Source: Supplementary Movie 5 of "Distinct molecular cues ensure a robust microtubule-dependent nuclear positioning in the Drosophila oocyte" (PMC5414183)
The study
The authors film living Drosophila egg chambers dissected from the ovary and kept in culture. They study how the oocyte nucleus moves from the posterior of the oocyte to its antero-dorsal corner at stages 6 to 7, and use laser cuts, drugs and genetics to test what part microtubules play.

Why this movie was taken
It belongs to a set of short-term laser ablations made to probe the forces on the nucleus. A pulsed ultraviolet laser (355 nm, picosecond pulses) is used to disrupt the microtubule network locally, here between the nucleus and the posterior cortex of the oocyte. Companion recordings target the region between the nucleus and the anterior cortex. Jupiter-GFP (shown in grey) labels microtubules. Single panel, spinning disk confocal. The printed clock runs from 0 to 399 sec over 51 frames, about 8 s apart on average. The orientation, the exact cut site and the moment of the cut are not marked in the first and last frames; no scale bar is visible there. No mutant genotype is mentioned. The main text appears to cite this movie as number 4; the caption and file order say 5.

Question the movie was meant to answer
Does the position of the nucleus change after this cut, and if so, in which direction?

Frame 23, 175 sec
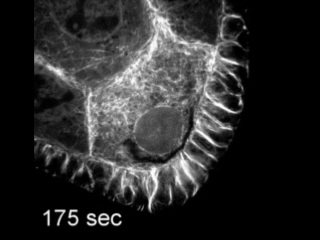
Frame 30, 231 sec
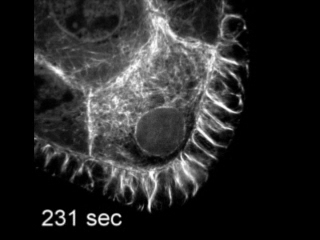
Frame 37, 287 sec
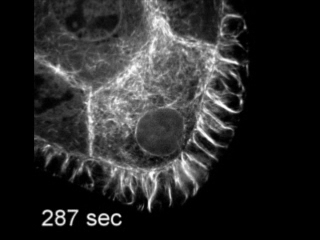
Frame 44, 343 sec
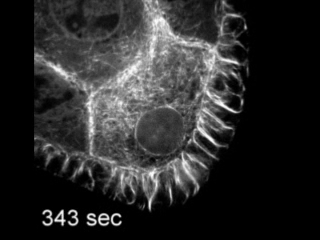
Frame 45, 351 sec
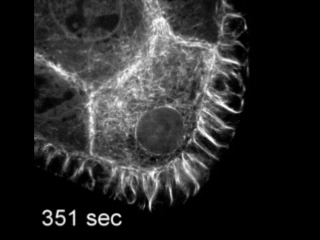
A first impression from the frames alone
Microtubules refill the cut from its ends and the lateral cortex, and no aster appears behind the nucleus. Seen: from about 199 to 215 sec fine, roughly parallel filaments enter the lateral gap. The strip directly behind the nucleus refills last and stays patchy at 399 sec, with no radial focus there. Established: active centrosomes behind the nucleus are reported to drive its migration. Inference: if active centrosomes remained in this plane, regrowth should radiate from them. They may be out of plane, destroyed by the laser or weak here, so that most refilling comes from non-centrosomal filaments growing or sliding in.

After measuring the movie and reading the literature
Laser-cut microtubules behind egg nucleus return unevenly
In one filmed fly egg chamber, after a laser clears microtubules behind the nucleus, the marker signal returns first at the two ends of the cut and later and patchily behind the nucleus, but the film cannot show whether centrosomes help to rebuild them.

The oocyte nucleus sits against a dense bed of microtubules at its rear, and the question is what rebuilds that bed when a laser removes it. The deciding tests, growing ends, a centrosome marker and a z-stack, do not exist for this cut, so only the timing of marker return in one oocyte can be judged.

That timing is partly as the first reader described. Fluorescence disappears along an arc behind the nucleus by frame 25. The nucleus then settles towards the gap, so I traced its edge and discarded pixels it approached. Signal returns within 16 to 24 s at the upper lateral end and 24 s at the far left tip, and after 40 to 88 s behind the nucleus. One small spot almost straight behind the nucleus stays dark to the end. Fine strands occupy the upper lateral gap at frames 26 to 29.

It is not a clean sweep inward. Distance from the nearest end explains little, and a stretch behind the nucleus fills before its neighbours on both sides. Nor does the cortex lead: in the lateral gap and behind the nucleus, inner, middle and outer layers recover together, and only the left end fills from outside. Entry from above and below the plane is a natural alternative.

The missing aster carries no weight. A detector for radial arrays found almost none of the synthetic asters I inserted. Several persistent specks do form in the refilling zone, one directly behind the nucleus and absent just after the cut. No rays are seen to leave it; it may be debris, a strand seen end-on, or a centrosome. In another oocyte of this study the centrosomes sit at the rear of the nucleus, as in 92% of those counted by the authors.

Marker exchange is a further problem. The nucleus loses over a third of its signal after the cut and does not recover it, and the anterior-cut movie behaves similarly. That cut also refills unevenly with no visible aster, but does not clearly repeat the ends-first order.

The paper shows this oocyte in Supplementary Fig. 2F-I and reports a posterior shift in 14 of 14 nuclei, but does not map refill. Regrowth and possible centriole ablation were raised in review. Non-centrosomal nucleation is established there and in PMC4943857.

My reading is ordinary regrowth from the surrounding network, mixed with marker recovery. Whether centrosomes contribute is undecided.

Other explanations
1. Mostly fluorescence recovery on uncut or partly cut filaments: about 15% as the main cause. For: nuclear signal falls by about 38% without recovering and nearby follicle-side signal falls too, so bleaching or depletion is real. Against: the gap stays near zero for tens of seconds, far below nuclear signal, and the paper's figure shows this nucleus shifting into the gap, which suggests mechanical disruption. Not separable with a single label.
2. Centrosomes or nuclear envelope contribute, unseen: about 35% as a contributor, not exclusive of the main reading. For: centrosomes sit compactly against the rear of the nucleus (1 of 1 movie opened; 92% of 75 oocytes in the paper), envelope sites are 2.1 times as many on the posterior hemisphere, early islands and specks appear inside the gap. Against: no radial filaments seen, but the test has no power.
3. Specks are laser debris. For: the supplement calls the white dots in the anterior cut residual aggregates. Against for the speck at x157, y160: absent at frames 24 to 28, whereas debris in the anterior movie appears with the laser. Drift into focus or a strand seen end-on remain possible.
4. Nuclear shift brings signal into the gap: real at the nuclear edge; removing those pixels slowed apparent refill at 15 to 45 deg, while the fast ends and slow middle remained.
5. Uneven laser dose or defocus along the arc: not excluded; small drift, larger after frame 43.

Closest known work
Nearest opened: PMC5414183 (source, passages read): same cut, same oocyte, states for its two-photon cuts that regrowth is fast and maps non-centrosomal nucleation with colcemid. Left as new: only the uneven order of marker return along one cut.
PMC4943857 (opened, passages read): most oocyte microtubules grow from the anterior and lateral cortex, from Patronin/Shot foci; centrosomes cluster near the nucleus and oogenesis proceeds without them; regrowth followed after colcemid inactivation. Same idea of cortical non-centrosomal regrowth; differs in assay; no laser-cut gap in the passages read.
Zhao et al. 2012 Science: centrosomal microtubules push the nucleus; known only as cited in the source and review file, not opened.
PMC5643094 and PMC8896832: abstracts only; anterior/lateral non-centrosomal growth, and dynein moving whole microtubules, in this system.

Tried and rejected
Needed tests that cannot be run: origin and direction of growing ends (no EB1 at this cut), centrosome position (no marker), out-of-plane entry (single plane), polymer against marker recovery (one label). Run and failed: radial-focus detector, which missed synthetic asters and did not separate the colcemid movie. Orientation relative to the arc: dominated by cut edges. Early refill on the nuclear side of the gap: disappeared once the moving nuclear edge was excluded. Front speed along the lateral gap: correlation weak, no speed claimed. Spot insertion: spots 40 grey levels bright would stand out in 70 to 98% of placements, spots of 20 in 3 to 40%; tests brightness, not radial growth. Two-photon cut movies not opened because their captions list no microtubule label.

